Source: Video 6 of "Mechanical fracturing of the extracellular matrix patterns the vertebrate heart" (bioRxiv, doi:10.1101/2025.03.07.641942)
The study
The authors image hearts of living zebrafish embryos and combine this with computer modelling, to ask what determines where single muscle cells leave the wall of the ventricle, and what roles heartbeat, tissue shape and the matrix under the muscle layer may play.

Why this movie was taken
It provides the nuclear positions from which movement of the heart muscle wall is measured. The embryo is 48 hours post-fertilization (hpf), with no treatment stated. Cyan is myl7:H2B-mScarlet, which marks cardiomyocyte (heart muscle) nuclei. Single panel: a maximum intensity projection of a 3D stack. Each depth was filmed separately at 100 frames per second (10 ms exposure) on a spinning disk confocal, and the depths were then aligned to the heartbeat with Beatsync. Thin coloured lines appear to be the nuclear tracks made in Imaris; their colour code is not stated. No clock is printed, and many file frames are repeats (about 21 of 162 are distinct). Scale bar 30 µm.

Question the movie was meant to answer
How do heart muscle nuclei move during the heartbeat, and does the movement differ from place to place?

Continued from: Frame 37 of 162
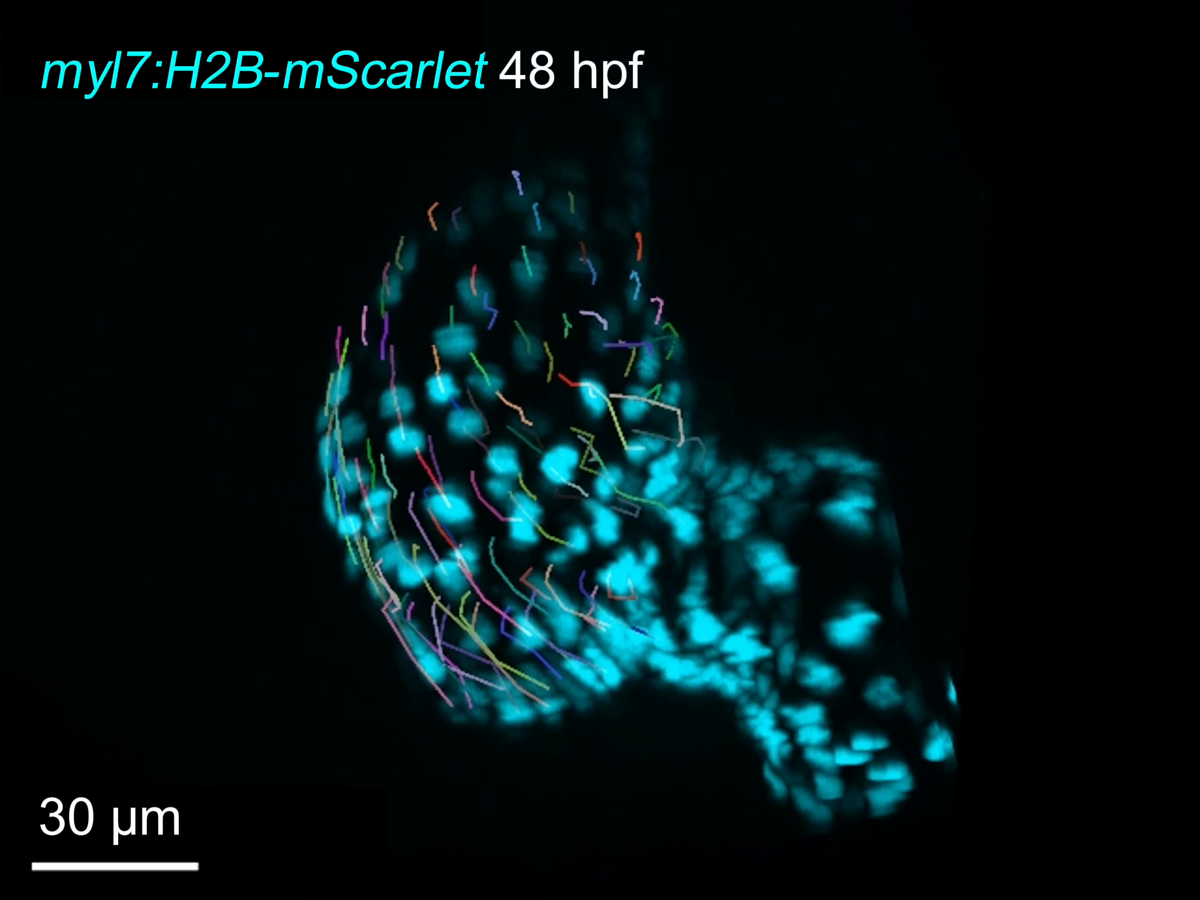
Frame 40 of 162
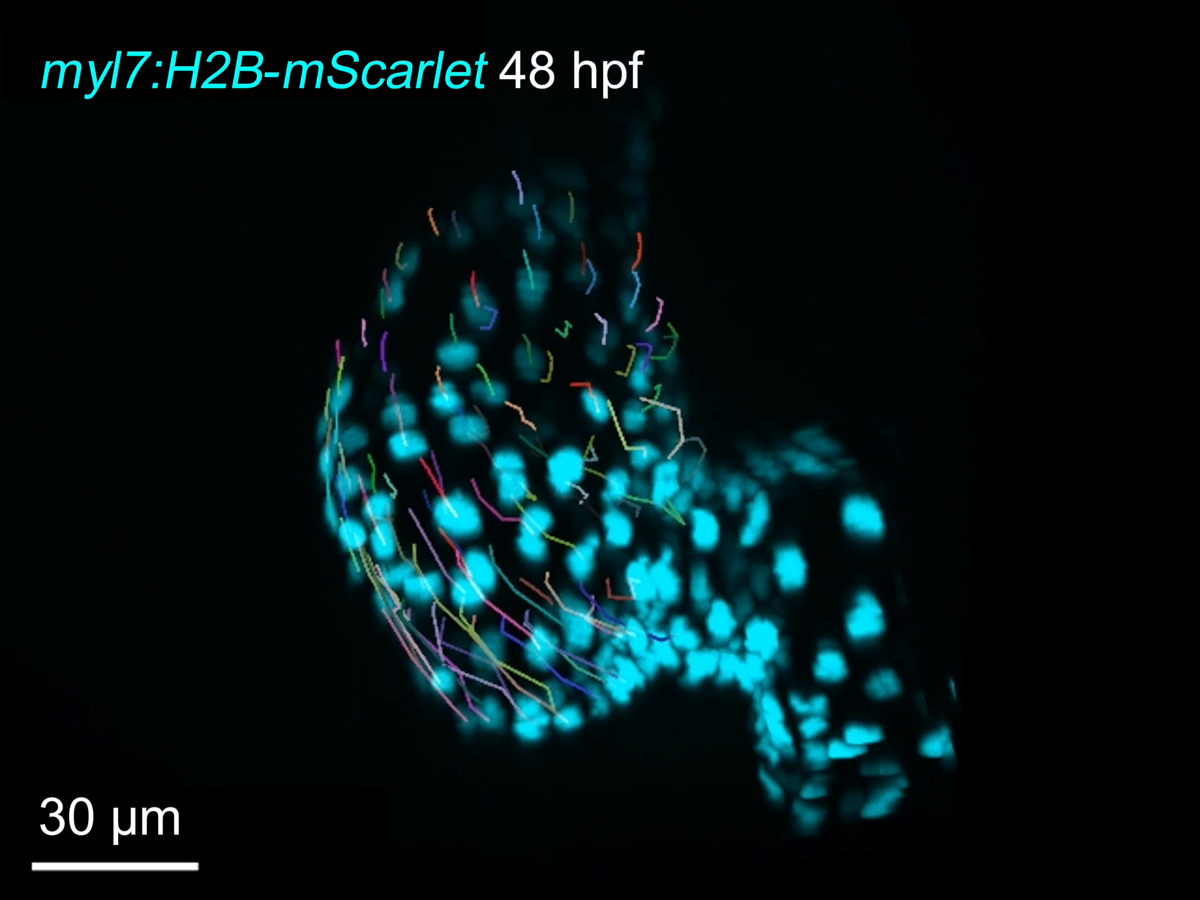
The heart is near the end of atrial contraction and ventricular filling, and both motions are slowing together. Large atrial nuclei nearest the canal advance only about 2–4 µm toward the atrium's far end, against 7–10 µm in the last step. Several still close on each other by 12–18%, so atrial muscle near the canal is probably near its shortest.

The ventricle's steep displacement gradient has largely flattened. Canal-side nuclei move about 3–4 µm, mid-wall nuclei mostly 1–3 µm, and some in the outflow half now 2–4 µm in the same direction. The chamber is therefore lengthening less and being carried bodily toward the atrium, perhaps because a nearly full, tauter wall passes the atrial pull along to the outflow half.

The inflow side of the atrium has already turned. Its upper margin moves back outward by 2–3 µm away from the canal, while the part beside the canal still draws inward by about 2 µm, so relaxation probably starts where contraction did. Faint nuclei at the far edge fade, perhaps as that wall moves out of view in depth. Canal and atrial nuclei become rounder and separately resolved as motion slows, which favours motion smear, more than real stretch, for their earlier elongation.

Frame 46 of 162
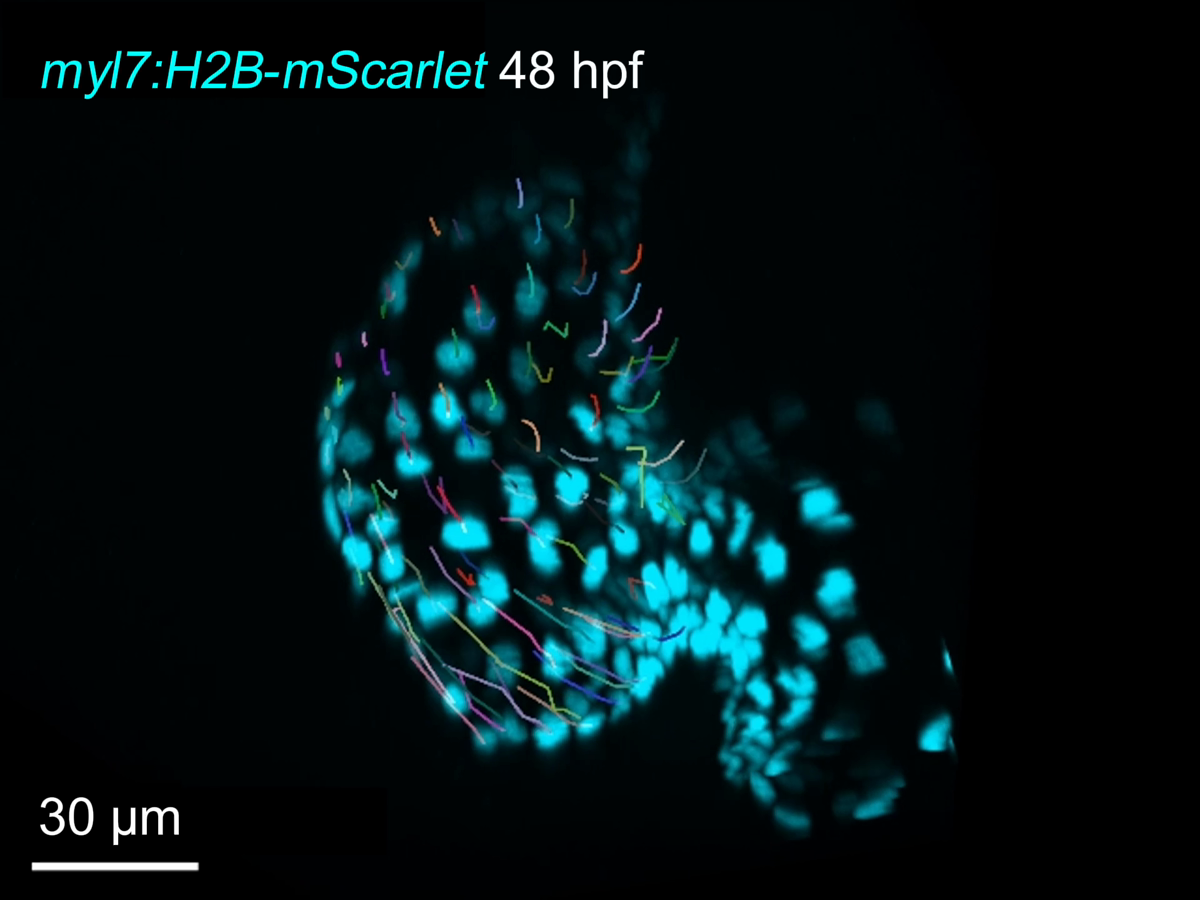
Atrial relaxation spreads from the inflow side while muscle toward the canal still draws together, and the ventricle keeps lengthening. Large atrial nuclei reverse and move 4–8 µm back toward the canal, in two steps of similar size, but the inflow-side nucleus moves only about 1–2 µm, so the gap beside it widens by about a third. The atrium's upper margin moves outward by a further 2–6 µm away from the canal and the wall facing the ventricle bulges too, which fits early refilling. Several canal-side atrial pairs still close by about a fifth to a quarter, perhaps because relaxation follows the same inflow-to-canal order as contraction; rotation in depth could contribute.

The canal's ventricular side moves about 2 µm atriumward as its atrial side moves about 2–4 µm the other way. Canal muscle is probably contracting, which would help limit backflow, although passive compression is possible.

Mid-wall and canal-side ventricular nuclei shift about 4 µm but outflow nuclei mostly 0.5–2 µm, so stretch has moved into the outflow half, whose atrium-facing side draws inward about 3 µm. My reading of a nearly full ventricle carried bodily was premature.

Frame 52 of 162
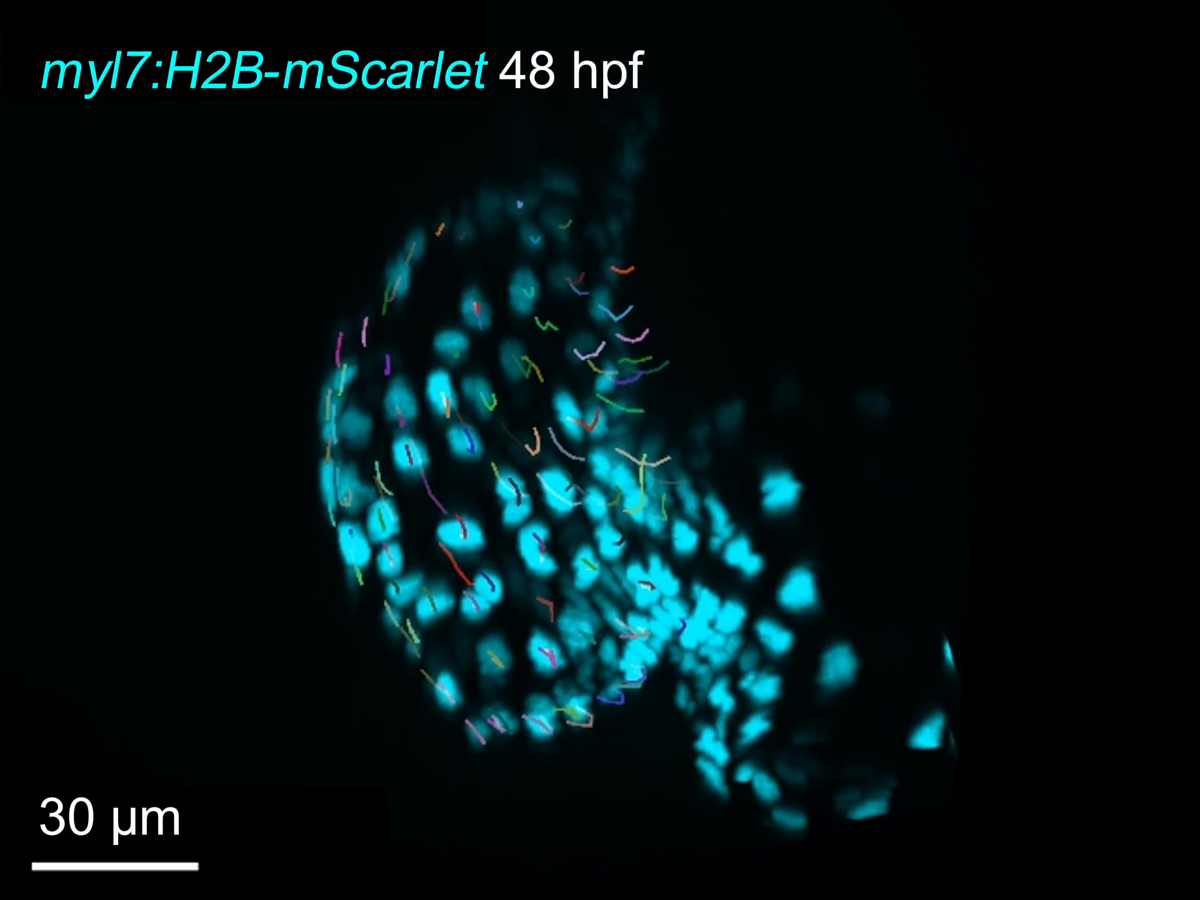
The ventricle reaches the end of filling and turns toward its next contraction, while the atrium keeps relaxing and refilling. The turn comes first in the outflow half, where mid-wall and outer nuclei already move 1–2 µm toward the outflow in the first step while canal-side nuclei are still stopping. By the second step most canal-side and outer-curvature nuclei have reversed too, by about 1–3 µm, leaving small hooks in their tracks; the outflow half's total reaches 2–4 µm. Nuclei on its atrium-facing side travel about 3–4 µm inward while the outer edge stays put, so the chamber narrows slightly from that side. This could be early active tension, or the outflow half recoiling as the atrial pull is released.

Atrial nuclei near the canal move another 5–8 µm toward it, but the inflow-side nucleus only 1–2 µm. Pairs in the middle of the atrium now separate by about 15%, and the atrium's upper margin and the wall facing the ventricle bulge outward, supporting refilling. Nearer the canal, spacing still shrinks by up to 17%, which strengthens the inflow-to-canal order of relaxation. Canal nuclei remain crowded, consistent with sustained canal contraction, though returning atrial wall could also compress them.

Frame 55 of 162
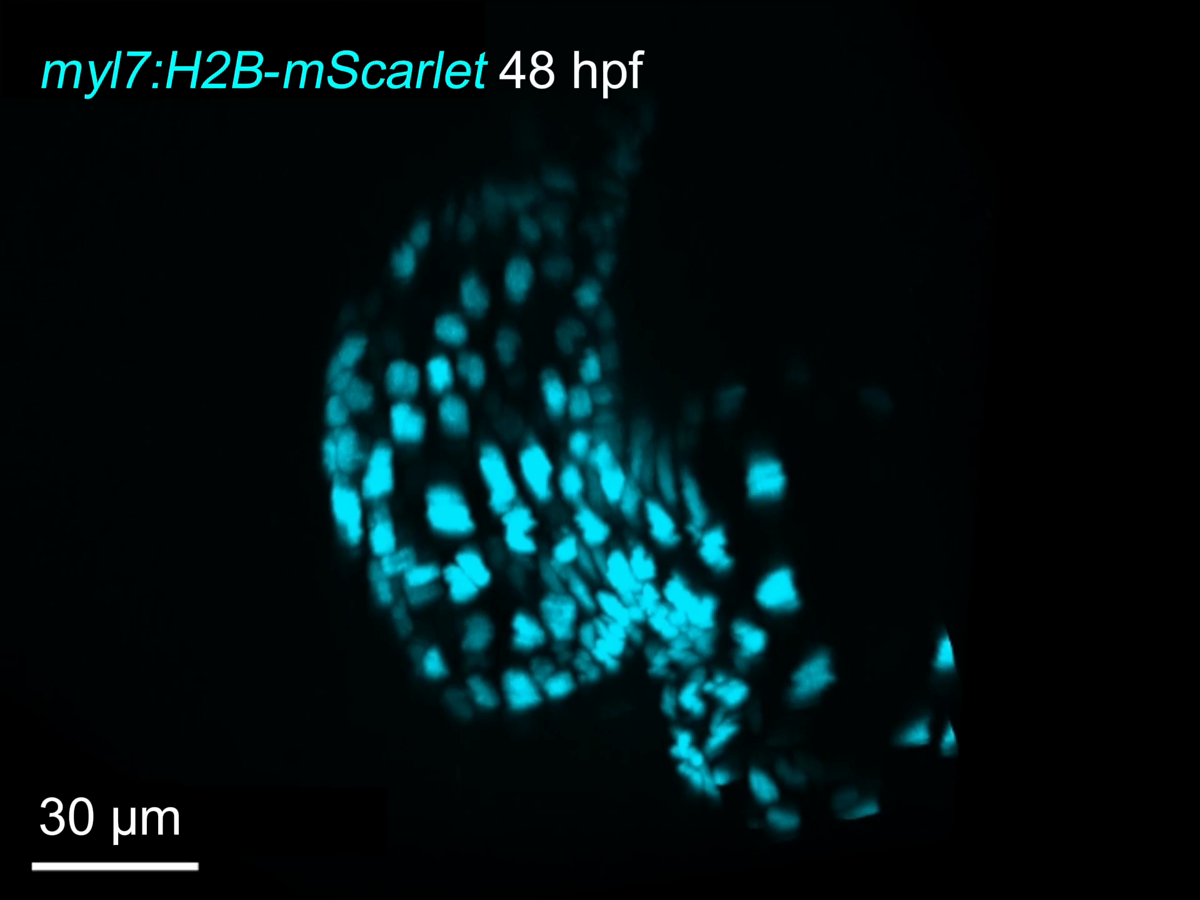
The ventricle is back in a partly contracted state because the reconstructed beat has restarted: this arrangement is the opening image again. All the tracks vanish at the single change, which spans the join in the cycle, so the displacement should not be read as a speed.

The jump still continues the reversal in the last note. Outflow nuclei lie only 2–3 µm further along, while mid-wall, canal-side and outer-curvature nuclei mostly lie 4–8 µm toward the outflow. That is the same gradient as in systole. Canal nuclei lie about 4–7 µm ventricle-ward and large atrial nuclei about 3–5 µm, fitting ventricular pull plus continued atrial relaxation; two upper atrial nuclei sit about 10% further apart.

The first frame therefore falls just after end-diastole, with contraction already begun. Canal-side nuclei look elongated along the chamber, though motion smear could explain that.

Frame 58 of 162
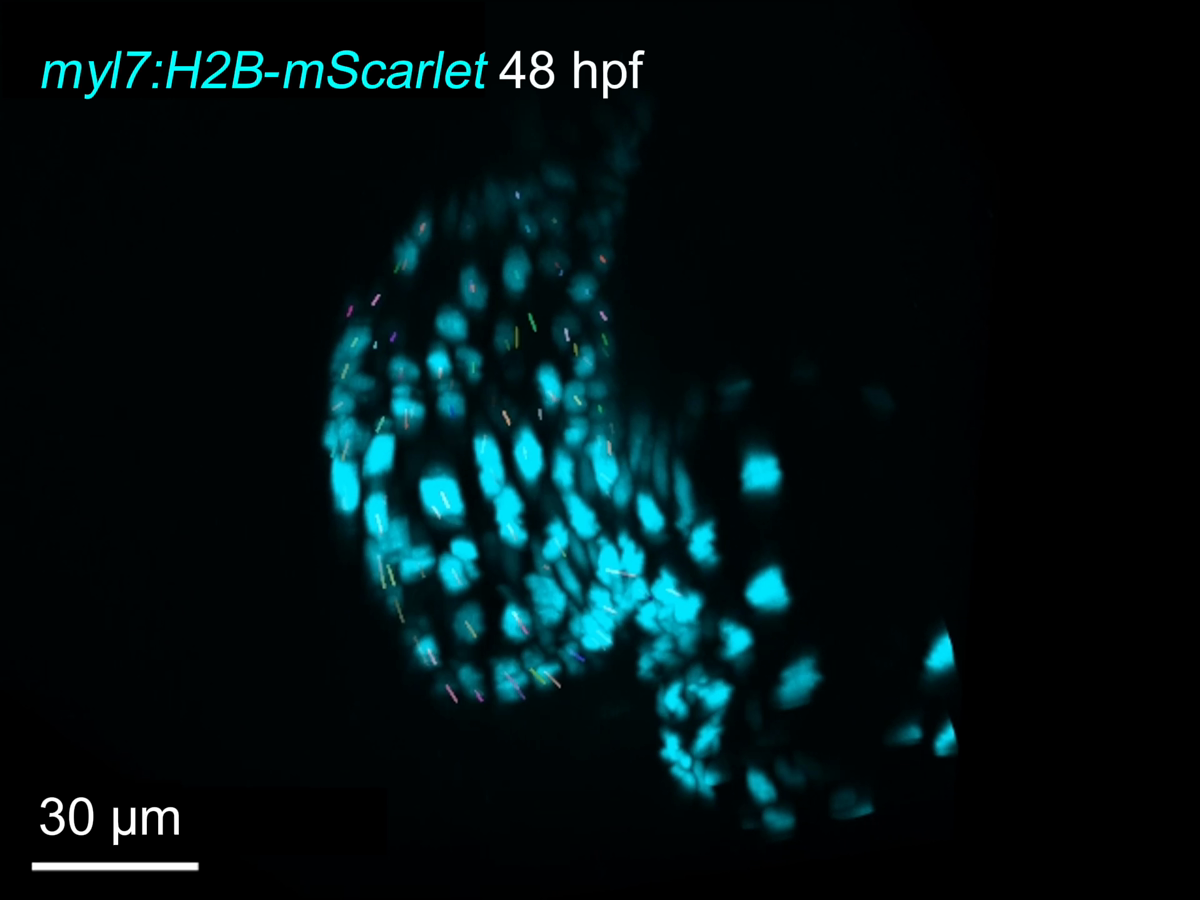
The ventricle again shortens toward its outflow end in early systole, but this step is the same reconstructed beat replayed, image for image with frame 4, not evidence that a second beat behaves alike. Large mid-wall and canal-side cardiomyocyte nuclei advance about 2.5–3.5 µm while nuclei nearer the outflow move about 1 µm, and their redrawn tracks trail back toward the canal. Spacing along the mid-wall falls only slightly, so the canal-side half is mostly carried along, as if myofibrils further along the chamber are pulling it.

The coupling to the atrium is plain here. Nuclei on the canal's atrial side move about 3 µm toward the ventricle, but the larger atrial nuclei only 1–2 µm, and gaps among these widen by up to about 8%. Ventricular pull probably stretches the atrial wall beside the canal. Atrial relaxation could add to this, and tilt in depth could mimic it; being a replay, the step adds no independent support.

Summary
Muscle contraction passes between two coupled chambers with some overlap, here followed through myl7:H2B-mScarlet cardiomyocyte nuclei. With no clock, times are file frames. From frames 1 to 16 the ventricle, already contracting at the start, shortens toward its outflow end, first mainly in mid-chamber and then in the canal-side half, with little narrowing; the atrium beside the canal is drawn out meanwhile. By frame 25 the canal-side half is still closing up while the outflow half broadens toward the atrium, probably in early relaxation, and the atrium's inflow-side wall has begun to draw inward. Atrial contraction then reaches the canal, and through frames 34–40 the atrium shortens toward its inflow side. The ventricle lengthens, mostly in its canal-side half, through probable filling plus atrial pull. From about frame 40 the atrium relaxes from its inflow side while canal muscle stays crowded and stretch reaches the ventricle's outflow half. The ventricle reverses at frames 49–52, outflow half first. From frame 55 the beat replays exactly, so the movie is one reconstructed cycle of 18 distinct images shown three times. It shows no cell leaving the wall; endocardium, matrix and blood are unlabelled.

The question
The movie answers this clearly for movement in the projected plane and partly for mechanics. Nuclei travel out and back mainly along the ventricle's long axis, and the distance differs by region. Canal-side nuclei lie roughly 20–22 µm apart between late contraction (frame 16) and filling (frame 46), against about 4–9 µm for nuclei nearer the outflow. Frames 31–37 show the steepest gradient. Direction differs too: around frame 25 the atrium-facing outflow wall swings sideways. Large travel is not large strain, because some wall is simply carried along; the study's own strain map at this stage peaks on the outer curvature rather than at the canal end. Projected depth, rotation and the single reconstructed beat limit local strain estimates and any link to where trabeculae form.

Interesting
1. The ventricle's halves are out of phase: around frame 25 one shortens while the other broadens. This could reflect regional relaxation timing or blood pushed into a compliant wall. I am moderately sure of the movement and unsure of the cause. Calcium imaging with 3D strain maps and labelled blood would separate these.

2. The atrium both contracts and relaxes from inflow to canal (frames 22–31 and 40–52), and the canal stays crowded after the inflow side has let go. Backflow through the canal is normal before valves form [PMC2773122], and sustained canal contraction might limit it. I am fairly sure of the order but less sure that canal contraction is active, since returning atrial wall could compress it. Canal calcium or voltage imaging, with blood-flow tracking, would test this.

3. Ventricular contraction appears to stretch the neighbouring atrial wall: gaps between large atrial nuclei near the canal widen by about 17–30% from frame 1 to 16 while the atrium's outer margin stays still. This could load atrial muscle and aid refilling. I am fairly sure of the widening and less sure of the cause, because atrial relaxation overlaps it. Selectively silencing ventricular contraction, optogenetically or in *half-hearted* ventricular myosin mutants, should reduce the stretch if ventricular pull causes it.

